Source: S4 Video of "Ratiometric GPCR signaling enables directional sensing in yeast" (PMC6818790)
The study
The authors mix haploid Saccharomyces cerevisiae of the two mating types (a and α) on agarose slabs at 30°C, film mating encounters, and test how polarity proteins, pheromone receptors and pheromone signalling behave in them.

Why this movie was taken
To follow activity of the mating MAPKs (Fus3 and Kss1) in single cells. Type a cells carry the sensor Ste7(1–33)–NLS–NLS–mCherry, which is exported from the nucleus to the cytoplasm when active MAPK phosphorylates it, so its nuclear-to-cytoplasmic ratio falls as activity rises. The α partners are wild type and carry no sensor. The strain also carries Spa2–GFP, not described as shown here. Three panels side by side, each following one mating a cell with neighbours in view. Fluorescence appears in inverted grayscale (darker = more sensor); probably maximum projections of 15 planes, 0.5 µm apart. 41 frames, 2 min apart, 80 min in all. No clock or scale bar is visible in the frames checked.

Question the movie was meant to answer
Does the distribution of the MAPK sensor between nucleus and cytoplasm change in cells during a mating encounter, and if so, when?

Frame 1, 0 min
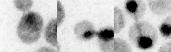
These are haploid yeast of two mating types reading each other's pheromone. In an a cell, the receptor Ste2 binds α-factor and frees Gβγ, which recruits the scaffold Ste5 so that Ste11 and Ste7 activate the MAPKs Fus3 and Kss1. These MAPKs drive mating genes, G1 arrest through Far1, and polarized growth toward a partner. In the sensor, a Ste7 docking peptide brings active MAPK to the NLSs; phosphorylation weakens import, so the sensor spreads into the cytoplasm. The experiment asks when during an encounter this switch is thrown.

Two of the three a cells are probably still dividing with low MAPK activity. In the middle and right panels, the sensor is packed into two nuclear masses joined by a thin strand, as expected for a nucleus stretched between mother and bud in late anaphase. In other work, S-phase cells ignore pheromone, while G1 cells export this sensor within 3 to 4 min and G2/M cells more slowly (PMC4521377).

The left cell differs: its sensor is spread through the cytoplasm with only about a twofold nuclear excess, and a smaller cell, probably its bud, sits against it. Cycling cells of this study, with no partner described (S3 Video), look the same while budded and before anaphase, so this need not mean pheromone signalling. Pale, even neighbours stand well above the empty medium, so they are probably also a cells, with dispersed sensor; α cells carry none and may not show at all. No fusion is evident.

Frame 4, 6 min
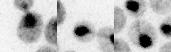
The cells are leaving mitosis, and their MAPK sensor is strongly nuclear. In the middle panel, sensor fills the smaller nuclear lobe by 2 min, then the two lobes draw apart while the bridge between them thins to a faint strand that is still visible at 6 min. The right-hand nucleus keeps its bridge through 4 min, leaving only a faint trace at 6 min. This fits late anaphase followed by nuclear division. The packed nuclei and pale cytoplasm argue for low MAPK activity.

The left cell stays diffuse until 4 min, then packs sensor into its nucleus within one 2-min step. A smaller spot appears simultaneously in the adjoining small cell, beside their junction, suggesting a nucleus pushing into a bud at anaphase. Cycling cells without a described partner pack sensor in the same abrupt way as the nucleus enters the bud neck (S3 Video), so this is probably a mitotic change and needs no change in pheromone. Cdk1 phosphorylation of the NLS, reversed at anaphase, could cause it, as could a fall in basal MAPK activity; the sensor cannot separate the two. No pheromone-driven export is evident yet.

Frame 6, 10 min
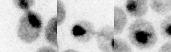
Cells are finishing mitosis out of step, and the first hint of sensor leaving a nucleus appears in the right panel. There, the upper cell, probably the sister of the central one given their earlier bridge, has a smaller nuclear signal at 8 min and a clearly paler one at 10 min, while its cytoplasm darkens. That opposite shift suggests export, as expected if MAPK activity rises on entering G1, but one or two steps cannot exclude nuclear movement or changed import, and cycling cells without a described partner also lose nuclear sensor after division (S3 Video). The central cell's sensor stays strongly nuclear, its cytoplasm only slightly darker; its nucleus moves inward and changes shape, probably recoiling after division.

In the middle panel, a fine bridge between the nuclei persists at 8 min and is fainter at 10 min.

In the left panel, the nucleus stretches toward the junction while the spot in the smaller cell strengthens, supporting anaphase through the bud neck. Neither of these two cells shows export.

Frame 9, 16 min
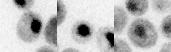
The MAPKs may be switching on in the central a cell of the right panel as it enters G1. Its nuclear sensor falls slightly by 12 min, more by 14 and sharply by 16, from about 3.5 to 2.5 times the cytoplasm, while its cytoplasm darkens. These opposite shifts support export; bleaching would not fill the cytoplasm. The change begins about 6 min after its nuclear bridge was lost, consistent with Cln–Cdk1 inhibition being low in early G1, so that Fus3 and Kss1 can respond to pheromone. Cycling cells without a described partner, however, can lose nuclear sensor about as fast after division (S3 Video), so the start alone does not prove a pheromone response. The upper cell, its probable sister, wavers through 14 min before paling further at 16, and the cell at the right edge shifts the same way after 12 min. The residual nuclear excess means at most partial activation.

In the left panel, the nucleus withdraws from the junction and rounds up by 14 min, as expected after division. The middle cell's nucleus rounds and centres by 16 min, with the bridge gone. Both keep sensor strongly nuclear, so leaving mitosis alone does not immediately cause export.

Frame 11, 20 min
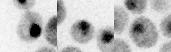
Sensor now leaves the nucleus in the middle panel's central a cell, as expected if its MAPKs are switching on. Its nucleus is still packed with sensor at 18 min while the cytoplasm is already slightly darker; by 20 min the nuclear signal has shrunk and paled and the cytoplasm has clearly darkened. The neighbouring a cell, probably its sister, begins the same shift by 20 min. Saturated nuclei could hide an earlier start, but the visible drop comes some 6–10 min after the last traces of the nuclear bridge at 10 to 12 min, a lag similar to the right panel's. That repeat ties the shift to entry into G1. It may be G1 permitting a pheromone response, or partly the post-mitotic fall that cycling cells show without a described partner (S3 Video); shared exposure to a nearby α cell could also contribute.

The right panel's central cell keeps a nuclear excess of about two and a half times the cytoplasm from 16 to 20 min without falling further, so any activation there is still partial.

The left cell, which divided later, still holds its sensor in the nucleus, fitting the same order. No fusion is visible.

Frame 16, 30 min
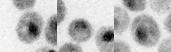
The right panel's central cell now gives the stronger evidence that pheromone has activated its MAPKs: its sensor becomes nearly even by 24 min, less than 20 min after its nuclear bridge was lost. Cycling cells without a described partner keep about a twofold nuclear excess or more for roughly 35 min after dividing (S3 Video). Sensor then returns to the right nucleus from 28 min and is about twofold enriched at 30, so MAPK activity may be fluctuating with a nearby pheromone source.

The left a cell, the last to divide, begins export. Its nucleus stays packed with sensor through 26 min, shrinks slightly at 28, then pales at 30 as the cytoplasm darkens. This comes about 14–16 min after its nucleus rounded up, so G1 entry probably permits the change, while pheromone's share in it is not yet clear. The small cell above, possibly its sister, loses its nuclear spot earlier, by 26 min, though it is cut by the crop edge.

In the middle panel, the central cell exports until 24 min, then holds a modest nuclear excess. Its probable sister pales until 26 min but is strongly nuclear again at 28 and 30, so the two now differ, perhaps through unequal pheromone exposure. No fusion is visible.

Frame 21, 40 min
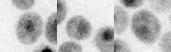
Sensor export deepens in all three central a cells, though none holds it evenly yet. The left cell's nucleus, already paler at 32 min, loses most of its excess by 34, then keeps about twofold enrichment to 40, so its activation is partial and has stalled. The right cell's return of sensor to the nucleus peaks at 32 min, which makes the dip in MAPK activity more believable. Export then resumes, leaving the sensor almost even by 38. The middle cell's nuclear excess holds to 32 min, falls to a weak one by 36 and stays there to 40. These low levels in the right and middle cells come sooner after division than in cycling cells without a described partner (S3 Video), which favours pheromone-driven MAPK activity over the cell cycle alone.

Neighbouring a cells behave differently: the middle cell's probable sister stays strongly nuclear, and the upper cell in the right panel regains nuclear sensor toward 36 min. G1 entry therefore cannot be the whole explanation; local pheromone, or renewed cell-cycle commitment in those neighbours, probably separates their responses. No mating projection or fusion is evident.

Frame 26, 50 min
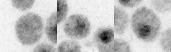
The a cells diverge, showing that MAPK activation is still reversible. The left cell's residual nuclear sensor weakens from 44 to 46 min, is barely distinguishable at 48 and is even with the cytoplasm at 50, implying its highest MAPK activity so far. The right cell goes the other way: sensor gathers in its nucleus from 46 min and reaches about two and a half times the cytoplasm at 50, well short of the packed state seen during division. The middle cell also reverses, from a weak excess at 44 min to about twofold at 48, easing slightly by 50. MAPK activity has probably fallen in these two, perhaps because local pheromone dropped or the cells recommitted to division. In other work, inhibiting Fus3 returns this sensor to its basal nuclear level within 7 min (PMC4521377), so a reversal at this pace is plausible. The middle cell's probable sister stays strongly nuclear.

The cell below the left one loses its intense nuclear signal within one step, by 44 min. That is faster than the central cells' export, and nuclear movement at the crop edge could contribute. No fusion is visible.

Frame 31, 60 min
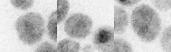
All three central a cells are raising MAPK activity by 60 min, after each has shown that activation can reverse. The left cell's sensor, even at 50 min, re-enters the nucleus at 52, is clearly concentrated there by 54, then leaves again, with only a weak excess at 60. The right cell's nuclear excess climbs to its peak at 54 min, pales from 56 and is almost even with the cytoplasm at 60. That quick re-export, with no bud visible, makes recommitment to division less likely. The middle cell's nuclear excess is still about twofold at 52 min, then fades almost completely.

Each rise and fall takes only minutes, so Fus3 and Kss1 are probably following changing pheromone input, perhaps as a partner's or the cell's own polarity site moves. This sensor cannot show that, but mating cells in the same study have polarity patches that wander before settling (S2 Video), the search described as indecisive (PMC9027094). The middle cell's probable sister keeps a strong nuclear excess but begins to pale from 56 min, so neighbours may share a rising pheromone level. Bleaching is an unlikely cause, since its cytoplasm does not fade. Whether activity now holds remains open; no fusion is visible.

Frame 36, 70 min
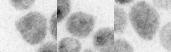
The three central a cells now hold high MAPK activity and begin to change shape, the first clear sign here of polarized growth. Their sensor stays nearly even between nucleus and cytoplasm from 62 to 70 min, with only a weak excess flickering in the middle cell, so the earlier reversals do not recur. Nuclear excess is now lower than cycling cells reach without a described partner (S3 Video), so the cell cycle alone is unlikely to explain it. The right cell narrows at one end by 64 min, and the left and middle cells each develop a blunt corner by 64 to 68. These are probably early mating projections, built where Cdc42 directs actin and secretion. An α partner would carry no sensor, so contact cannot be judged, and fusion is not visible.

The middle cell's probable sister goes on exporting: its nucleus shrinks and pales while its cytoplasm darkens slightly, leaving about a twofold excess at 70. Its earlier retention of sensor therefore did not mean it could not signal. Meanwhile, the cell at the middle panel's upper edge gains a strong nuclear signal between 64 and 66 min, perhaps mitotic re-import, falling MAPK activity, or a nucleus moving into view.

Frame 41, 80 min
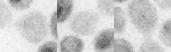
All three a cells fuse with their α partners, probably between 78 and 80 min. Through 78 min MAPK activity stays high, with the sensor nearly even and the pointed projections persisting, sharpest in the left and middle cells. Within one step each cell then loses about half to two-thirds of its signal, while faint sensor appears in a previously unseen neighbour beyond its tip. That is cytoplasmic mixing through a fusion pore, made when the walls between partners are digested and the membranes merge. Nearby a cells keep their signal, so bleaching or lysis is unlikely. The α cells carried no sensor, so contact before this step was invisible.

The three clips were probably aligned on fusion, so their shared timing since 60 min need not reflect synchrony.

The movie thus shows early, partial and reversible export, then about 16–18 min of steadily high MAPK activity before fusion, perhaps once partners had locked their polarity sites together. In other mating cells of this study, the Bem1 patch stops wandering and holds one place for roughly the last 30 min of the clip, which ends at fusion (S2 Video). The middle cell's probable sister, still with about twofold nuclear excess, does not fuse.

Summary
Budding yeast a cells sense α-factor through Ste2 and Gβγ, which activate Fus3 and Kss1 on the Ste5 scaffold. Active MAPK phosphorylates the sensor and drives it out of the nucleus. At the start the three a cells were finishing mitosis, and by 6 min their sensor was strongly nuclear, indicating low MAPK activity. Nuclear sensor began to fall after division, at 12–16 min in the right cell, 18–20 min in the middle and 28–30 min in the left. Cycling cells show a similar start (S3 Video), so entry into G1 may explain part of it, but the right and middle cells went further and sooner, becoming nearly even by 24 and 36 min. Activation was at first partial and reversible: sensor partly returned to the right nucleus at 30–32 min and again at 48–54, to the middle around 48–52, and to the left at 52–56. All three were nearly even by 60–62 min and stayed so to 78 min, while blunt, then pointed projections grew. Between 78 and 80 min each cell lost about half to two-thirds of its signal as sensor appeared in a previously unseen partner, consistent with cell fusion and cytoplasmic mixing.

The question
Yes: the sensor shifts from nucleus to cytoplasm during the encounter, in two phases. Early export is partial and fluctuating. The final rise in activity starts some 24–30 min before fusion, and for the last 16–18 min the nuclear excess stays flat at only about 1.3–1.5 times the cytoplasm, lower than nucleated cycling cells of S3 Video reach (about 1.7 or more). The movie answers clearly that the distribution changes, and when relative to fusion, in these three cells. It answers only partly what triggers the change. The α partners carry no sensor, so first contact and polarity alignment cannot be seen. Saturated nuclei hide the earliest export and understate the early ratios, and the first fall after division overlaps with what the cell cycle does alone. Sensor distribution at 80 min reflects mixing, so it should not be read as activity.

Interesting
1. Division changes the sensor without pheromone. The left cell's sensor went from diffuse to nuclear within one step (4–6 min) as its nucleus approached the neck, and cycling cells without a described partner do the same at anaphase (S3 Video). Quite sure of the pattern; whether Cdk1 acts on the NLS or basal MAPK activity falls is a guess. Test with docking-dead and non-phosphorylatable sensors, a spindle marker and Cdk1 inhibition.

2. Activated cells can switch partly back within minutes. The right cell's nucleus refilled to about 2.7 times the cytoplasm by 54 min, then emptied by 60. The sensor can follow this, since it returns to its basal level within 7 min of Fus3 inhibition (PMC4521377). Changing pheromone input as polarity sites wander is a likely but unseen cause: in other mating cells of this study Bem1 patches wander, then hold still for roughly the last 30 min (S2 Video). Test by imaging sensor and polarity sites together in both partners, and by holding pheromone constant in microfluidics, with and without the phosphatase Msg5.

3. Probable sisters respond differently. The middle cell's neighbour began to export with it at 20 min, refilled its nucleus at 28, stayed mostly nuclear until about 54 min, then exported only partly and did not fuse. The central cell was the smaller of the pair at first, so it may be the daughter. Unequal pheromone exposure, or mother–daughter differences in G1, could explain this. The difference is clear, the kinship less so. Test with lineage tracking, Whi5 as a G1 marker and uniform pheromone, which should remove the difference if exposure causes it.

